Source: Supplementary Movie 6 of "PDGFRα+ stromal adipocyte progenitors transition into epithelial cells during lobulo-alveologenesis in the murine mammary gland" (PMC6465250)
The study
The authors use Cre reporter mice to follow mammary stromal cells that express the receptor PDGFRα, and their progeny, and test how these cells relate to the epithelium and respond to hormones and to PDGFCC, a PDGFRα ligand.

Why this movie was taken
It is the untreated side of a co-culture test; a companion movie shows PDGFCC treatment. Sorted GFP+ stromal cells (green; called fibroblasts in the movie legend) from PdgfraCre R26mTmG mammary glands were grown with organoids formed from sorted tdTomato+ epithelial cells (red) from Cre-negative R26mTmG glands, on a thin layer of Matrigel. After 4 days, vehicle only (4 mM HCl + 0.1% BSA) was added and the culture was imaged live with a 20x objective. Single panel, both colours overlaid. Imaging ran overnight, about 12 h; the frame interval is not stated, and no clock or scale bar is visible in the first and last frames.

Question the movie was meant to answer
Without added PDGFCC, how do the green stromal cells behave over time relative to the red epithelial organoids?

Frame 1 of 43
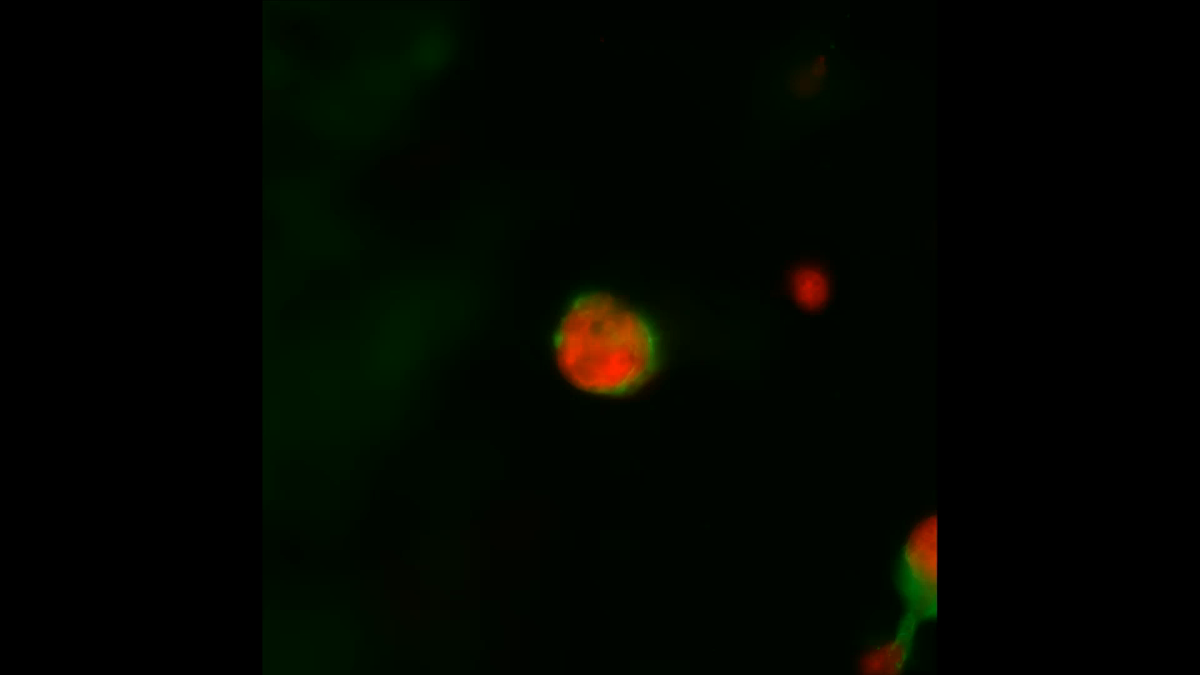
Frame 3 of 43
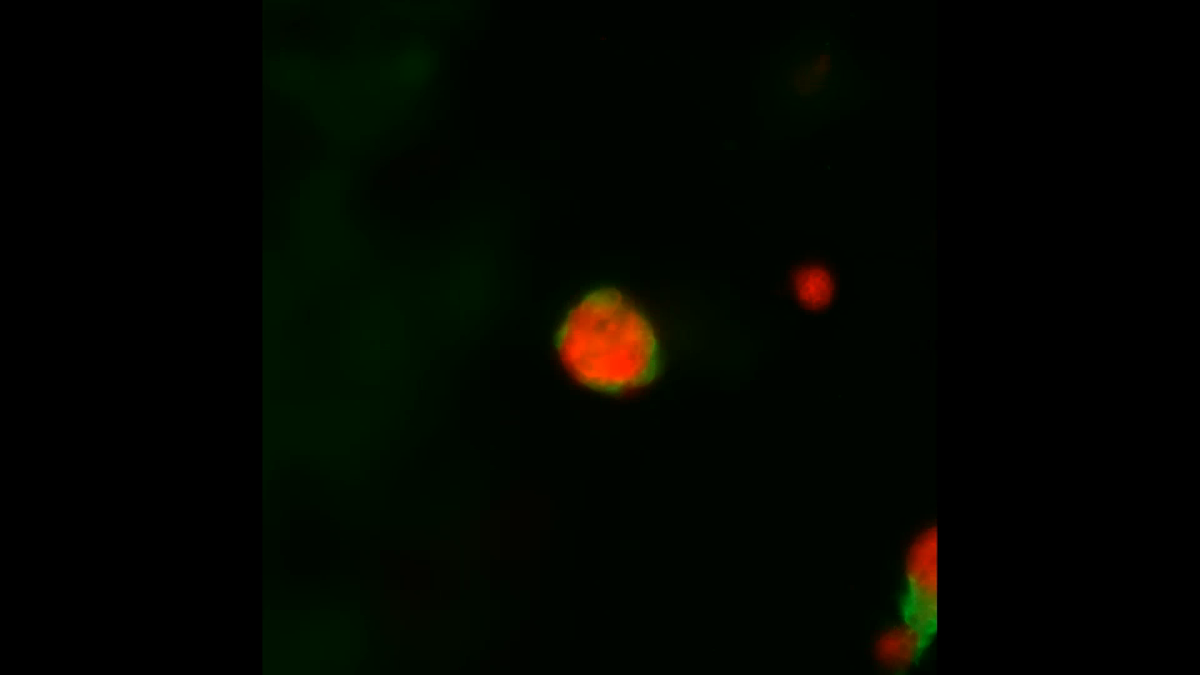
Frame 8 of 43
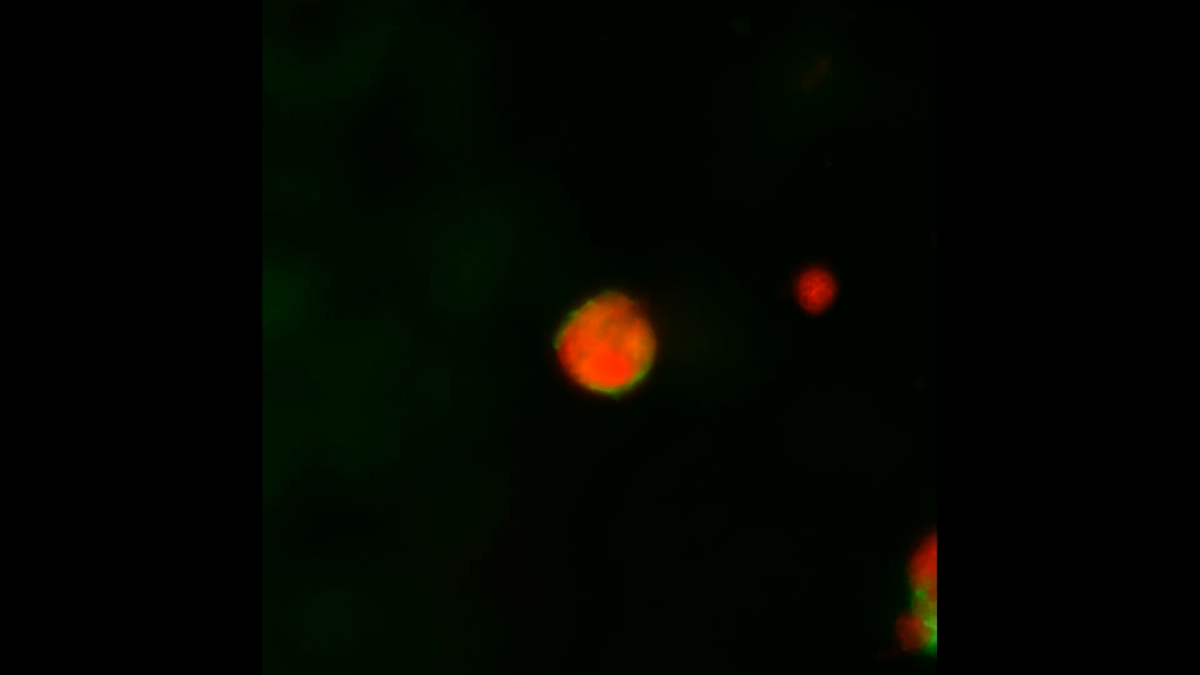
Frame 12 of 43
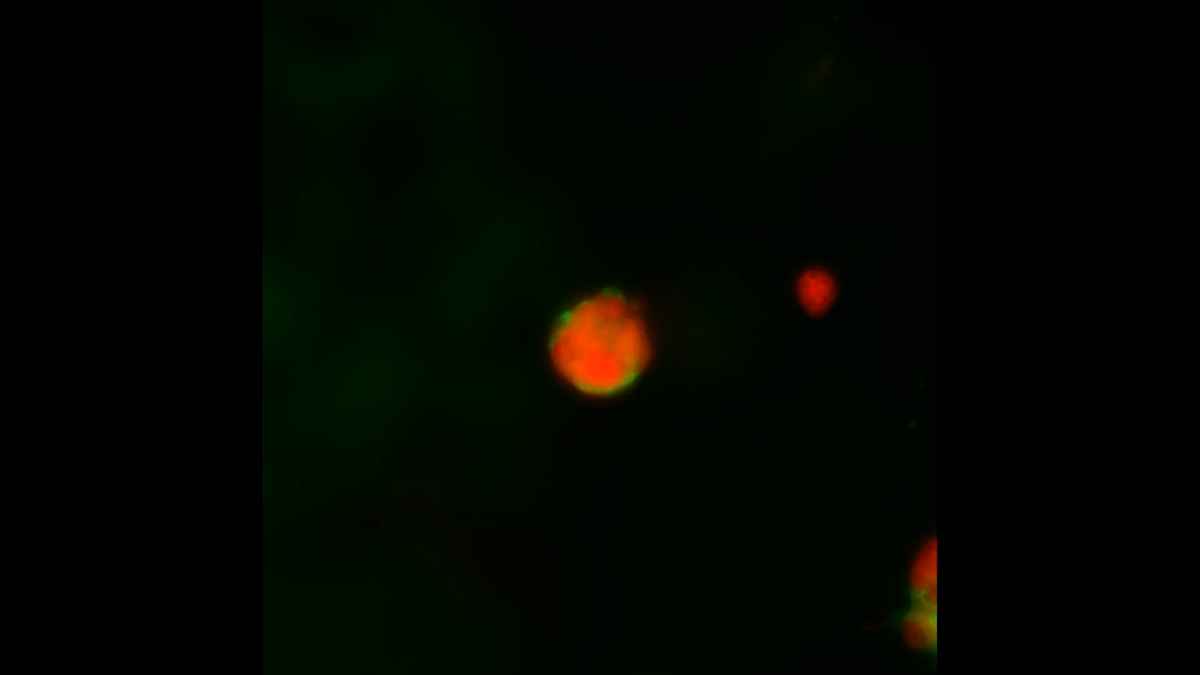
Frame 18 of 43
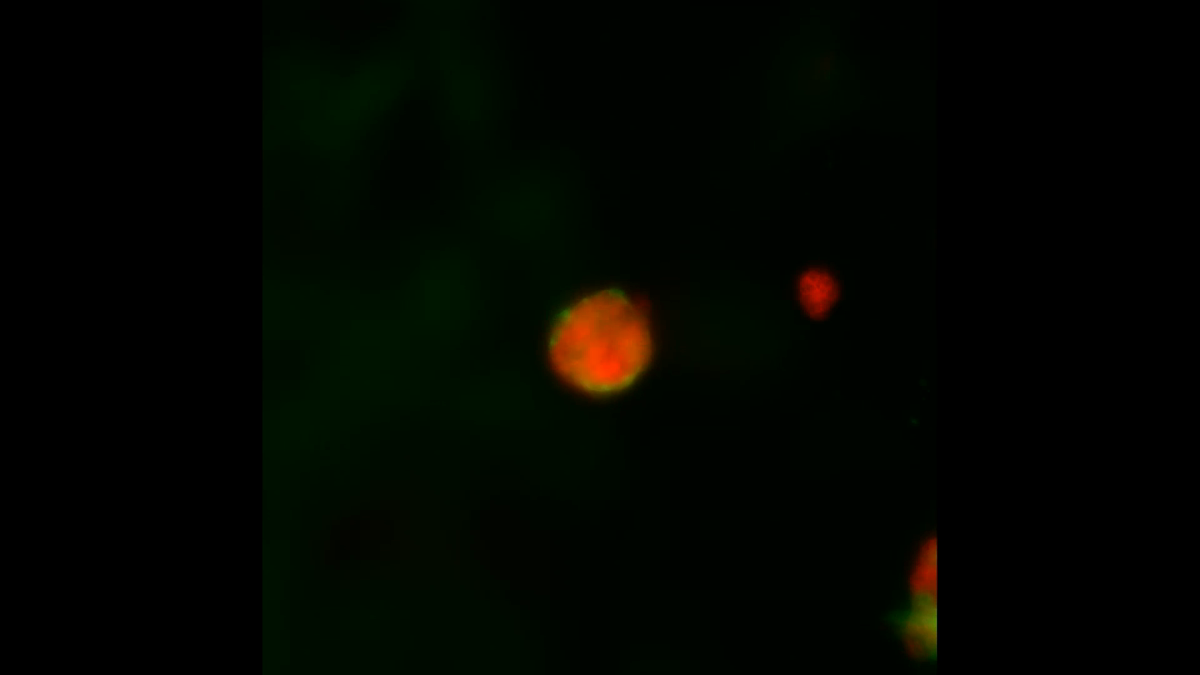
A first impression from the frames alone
Bridging stroma is caught between two epithelial bodies as they merge into one outline, a possible way into an organoid without invasion. Seen: a GFP+ strand links two separate tdTomato+ bodies at frame 1. By about frame 8 the bodies nearly touch, and from about frame 23 they share a nearly continuous, lens-shaped outline with GFP still between them. The outward stromal process has mostly gone by then. Inference: stroma that pulls two epithelial bodies together could end up enclosed between them without crossing an epithelial layer. A later snapshot could then be misread as invasion or as an epithelial-stromal fate change. Enclosure is not proven, because the group is cut by the field edge and GFP may lie above or below it.

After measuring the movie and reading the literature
Connective cells bridge two converging epithelial balls
In the one bridged pair seen, in an untreated culture, a strand of connective-tissue cells shortened while the two balls of epithelial cells it linked came together, leaving green cells in or over the cleft, though the movie cannot show what pulled them or whether any green cells ended up inside.

What cannot be tested comes first: this single-plane widefield movie cannot show what pulled the bodies together or whether any stroma was enclosed. Those need a cut or inhibited strand, and optical sections with a basement-membrane stain. The evidence is one pair, cut by the field edge.

The movie is the vehicle control for a test of whether PDGFCC makes PDGFRα-lineage stromal cells enter mammary organoids. At the start, two red epithelial bodies are separated by a gap with almost no red (1 grey level) but clear green (54). A green strand spans it, ending in a forked foot on the lower body. The strand shortens while the bodies converge: bulge separation falls from at least 110 px to 57 px at frame 8 and 46 px at frame 12, then stays at 46-57 px. The bodies move in opposite vertical directions while neighbours move about 6 px or less. The one bridged pair converged; none of four unbridged pairs in two movies did, although those began farther apart. If the movie spans 12 h, most of the approach took about two hours (inference).

The first reader's endpoint needs correction. Contact depends on threshold, from frame 4 to frame 8, and a small gap persists in the brightest red at frame 12. The bodies do not become one smooth body: a notch about 10 px deep remains to the end, with green in and around it. Blurred green makes the combined outline look smoother in the middle of the movie. Green fluorescence leaves the crop, so its fall is not evidence of enclosure.

The best explanation, for this pair, is that bridging stroma helped gather the two bodies, about 55%. Strand and gap shrink together, which does not show which drives which. Green reaches the field edge from frame 1, so an unseen link is possible, and the medium contained a ROCK inhibitor, which argues against a simple contractile account. Enclosure is about 12%; green above, below or around the cleft is more likely.

The companion PDGFCC movie has no bridged pair. It shows green in clefts of an organoid already multilobed at frame 1, which raises the same ambiguity but does not refute the paper's reading.

The paper does not report the event, and Fig. 7h crops out the bridge and lower body. The nearest paper opened, PMC10805323, establishes fibroblast contact and contractility in mammary organoid branching and excludes fused organoids from counts. What is left as new is one example of a stromal bridge between two organoids that converge. Its value is a caution: section stroma-joined organoids optically before scoring green cells in a cleft as invaders.

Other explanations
1. Epithelial adhesion or spreading draws the bodies together and stroma crumples passively. FOR: weak red signal reaches the cleft by frames 3-6; organoids can fuse without stroma. AGAINST: no red link in the visible gap at frame 1, yet large steps occur in frames 1-3. About 20%; may follow stromal pulling.
2. An off-field link or pull. FOR: green and red run off the edge from frame 1 and the lower body moves right. AGAINST: opposed vertical motion along the visible strand. About 20%.
3. Stage drift or focus as cause of the approach. AGAINST: neighbours static, unbridged distances steady or growing. Under 5%. Focus does alter how green and red overlap.
4. For the final state only: GFP above, below or around the pair, not enclosed. FOR: widefield single plane; green blur outside the red contour; notch persists. AGAINST: brightest green is centred in the cleft. About 65-70%; main rival to enclosure.

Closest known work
NEAREST, PMC10805323 (opened, passages read): GFP fibroblasts with tdTomato mammary organoids, time-lapse; fibroblasts contact organoids, sit at branch necks, are P-MLC2 positive; ROCK or myosin II inhibition blocks branching; fused organoids were excluded from quantification. Same: cell types, contact, organoid fusion as a known event. Left as new: a stromal strand linking two mammary organoids that then converge, in one pair; not found in the passages read.
PMC10240816 (opened, passages read): dermal contraction moves dermal cells around epidermal aggregates and stretches them; coalescence is a named phase; basement membrane lies between the two. Differs: skin, no bridged pair followed.
PMC8577825 (opened, keyword search only): no fusion passage found.
PMC8097322, PMC9617469 (search abstracts only, not opened): organoid fusion into airway tubes; actomyosin-driven mesenchymal condensation.

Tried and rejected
Drift. Spliced or repeated frames: eight evenly spaced near-duplicate pairs affect timing only. "One outline" from component count: rejected, contact depends on threshold and the notch persists. Falling GFP as enclosure: confounded by field edge and focus. Green-only area as proof of contraction: rejected, it falls with overlap too. Unbridged pairs as a full control: limited by larger separation. Red waist positions for frames 1-3 in a check (x 1839) are empty-row placeholders, not used. Not run, impossible here: perturbation, z-sections, basement-membrane stain. Literature searches for stroma pulling organoids together or being trapped between them found no direct match.

